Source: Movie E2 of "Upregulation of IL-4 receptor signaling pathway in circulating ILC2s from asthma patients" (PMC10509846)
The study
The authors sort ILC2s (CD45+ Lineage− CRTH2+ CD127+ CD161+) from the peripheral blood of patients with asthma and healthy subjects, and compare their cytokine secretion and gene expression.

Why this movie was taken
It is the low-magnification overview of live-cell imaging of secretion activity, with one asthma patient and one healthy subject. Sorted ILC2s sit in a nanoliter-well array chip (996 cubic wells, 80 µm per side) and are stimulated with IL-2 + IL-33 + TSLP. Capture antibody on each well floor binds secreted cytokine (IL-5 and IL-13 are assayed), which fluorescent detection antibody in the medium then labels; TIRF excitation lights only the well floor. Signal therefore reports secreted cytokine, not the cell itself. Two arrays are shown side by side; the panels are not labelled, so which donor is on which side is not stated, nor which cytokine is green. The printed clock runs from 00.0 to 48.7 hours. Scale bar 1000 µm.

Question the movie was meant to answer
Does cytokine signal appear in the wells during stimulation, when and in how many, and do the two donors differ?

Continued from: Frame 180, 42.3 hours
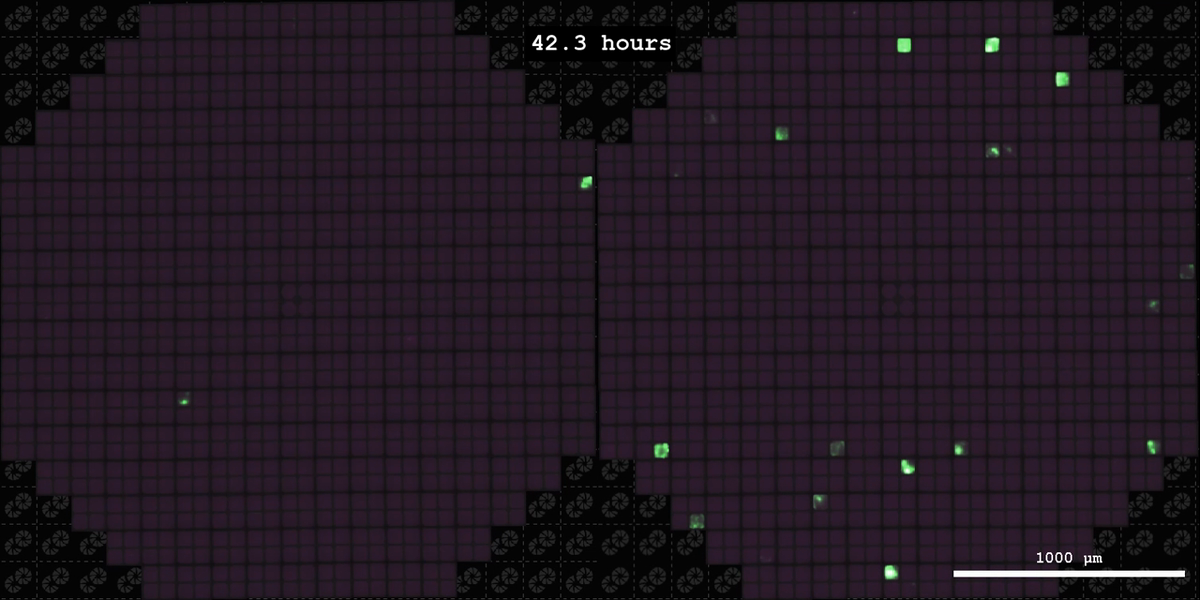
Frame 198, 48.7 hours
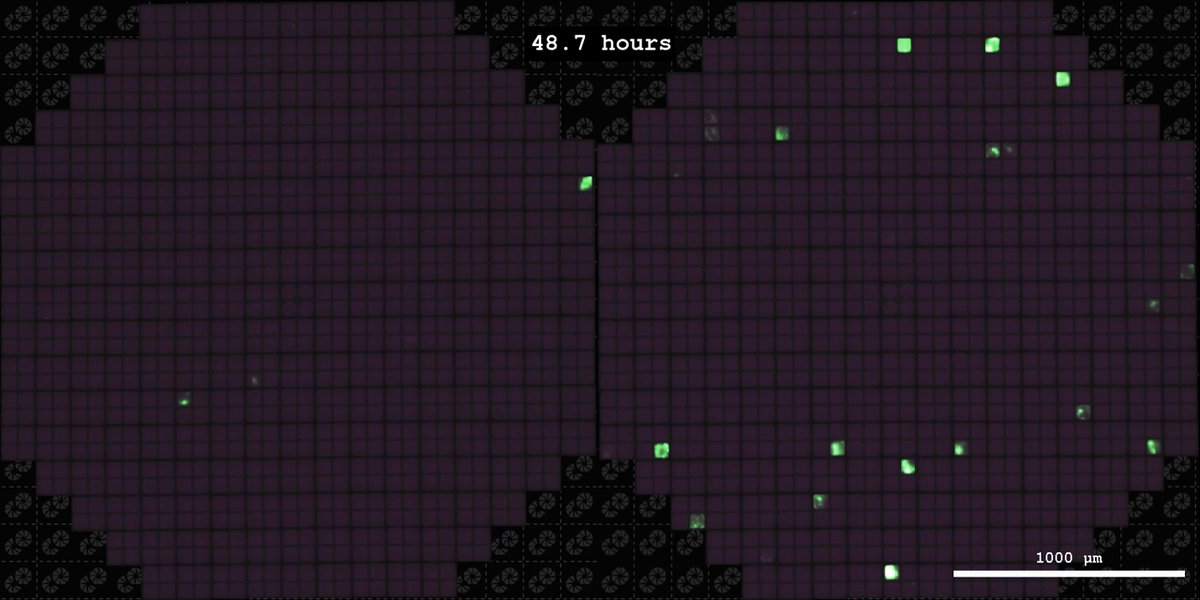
ILC2s are still being recruited at two days, and a weak secretor shifts to strong output within hours. In the first donor's array, the second of the two diffuse, faint wells gains a focus by 43.6 hours, is bright by 44.9 and brighter still by 48.7. Its cell probably raised its release or settled near the floor.

A well in the lower half, blank at 42.3 hours, shows a speck at 43.6 that grows into a clear, spreading deposit, as ongoing secretion predicts. Another faint deposit appears directly beside an already faint well, so local carry-over is possible there. Several weaker wells change little, through lower release or filled capture sites, but strong ones such as the fast responder at the lower margin still accumulate, most visibly in the second detection signal. In the late starter nearest the two brightest, the paper's high-magnification movie shows the single cell rounded up at 43.6 hours and two cells by 44.9 hours. That secretor has apparently divided while its deposit kept growing, so proliferation can add to late output.

The other donor's edge well gains modestly, and a new faint spot appears but is too weak to judge. The contrast, about sixteen clear wells against one, persists, but with one donor each and unknown cell loading it cannot establish a disease effect.

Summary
IL-33, TSLP and IL-2 stimulate sorted blood ILC2s, and antibody on each well floor captures the cytokine they release, so the signal is a cumulative record of secretion. Both donors' wells are blank at 0 hours. In the array with the scale bar, two wells carry deposits by 2.6 hours, and one fills its floor by about 9 hours. Two slower wells climb from about 13 hours, giving five detectable wells by 17.1 hours. A second group appears at 24 to 28 hours, a fast responder turns on between 31.8 and 34.4 hours, and several weak secretors step up between 37 and 45 hours. About sixteen wells are clear at 48.7 hours.

The other array gains one compact spot by 22.7 hours that stops growing at about 30 hours, one convincing responder from 30.5 hours and a faint late spot. The lag and sustained growth fit newly made cytokine, with cells probably differing in priming, although the movie shows neither transcription nor the cells.

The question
The movie answers this largely. Cytokine signal clearly appears during stimulation: none at 0 hours, five wells at 17.1 hours, about a dozen by 34.4 hours and about sixteen at 48.7 hours in one array. The other array is blank or nearly so until 18.4 hours, has one compact spot at 22.7 hours, and ends with one clear responder, that spot and a faint newcomer. The two donors therefore differ in timing and number, most plainly at 35.7 and 48.7 hours. The panels are unlabelled, but one well in the responsive array has the same deposit pattern and time course as the patient well in the paper's high-magnification movie, so the responsive array is very probably the asthma patient's. The movie cannot say which cytokine dominates or what fraction of cells responded, because loading and viability are unknown. One donor per group cannot establish a disease effect.

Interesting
First, onset ranges from before 2.6 hours to after 42.3 hours under the same stimulus. In other work by the same kind of imaging, only 2 to 4% of human ILC2s started secreting, with latencies spread over 60 hours (PMC10482971). Some ILC2s may circulate already primed while others need prolonged input. I am confident of the spread, less so of its cause, since slow accumulation also delays detection. Counting live cells per well, then comparing chromatin at IL5 and IL13 in early and late responders, would test it.

Second, some wells stay faint for hours and then brighten sharply, notably around 37 to 45 hours. This could be a switch from low to high output, but a cell settling on the floor or dividing could mimic it. The matched high-magnification well shows that this is a real concern: its one cell crawls across the whole floor, is out of focus at one time point, probably lifted off the floor, and becomes two cells by 44.9 hours. My confidence is moderate. Bright-field tracking of every well with an IL5 or IL13 transcription reporter would separate these.

Third, one detection signal leads and the second follows. The two earliest wells first show almost only the dominant signal; their second signal keeps climbing for the rest of the movie, and wells that start later carry more of it at the same dominant level. Cells may release one cytokine first and add the other later; in cultured mouse ILC2s, most start IL-5 and IL-13 together or IL-13 first (PMC10482971). The apparent mixture in very faint deposits is not evidence, because compressed video does not preserve their colour. Unequal assay sensitivity, spectral overlap between labels and saturation of the dominant signal could also shift the balance, so my confidence is low. Calibrating each channel with recombinant cytokine and adding single-label and isotype controls would test it.

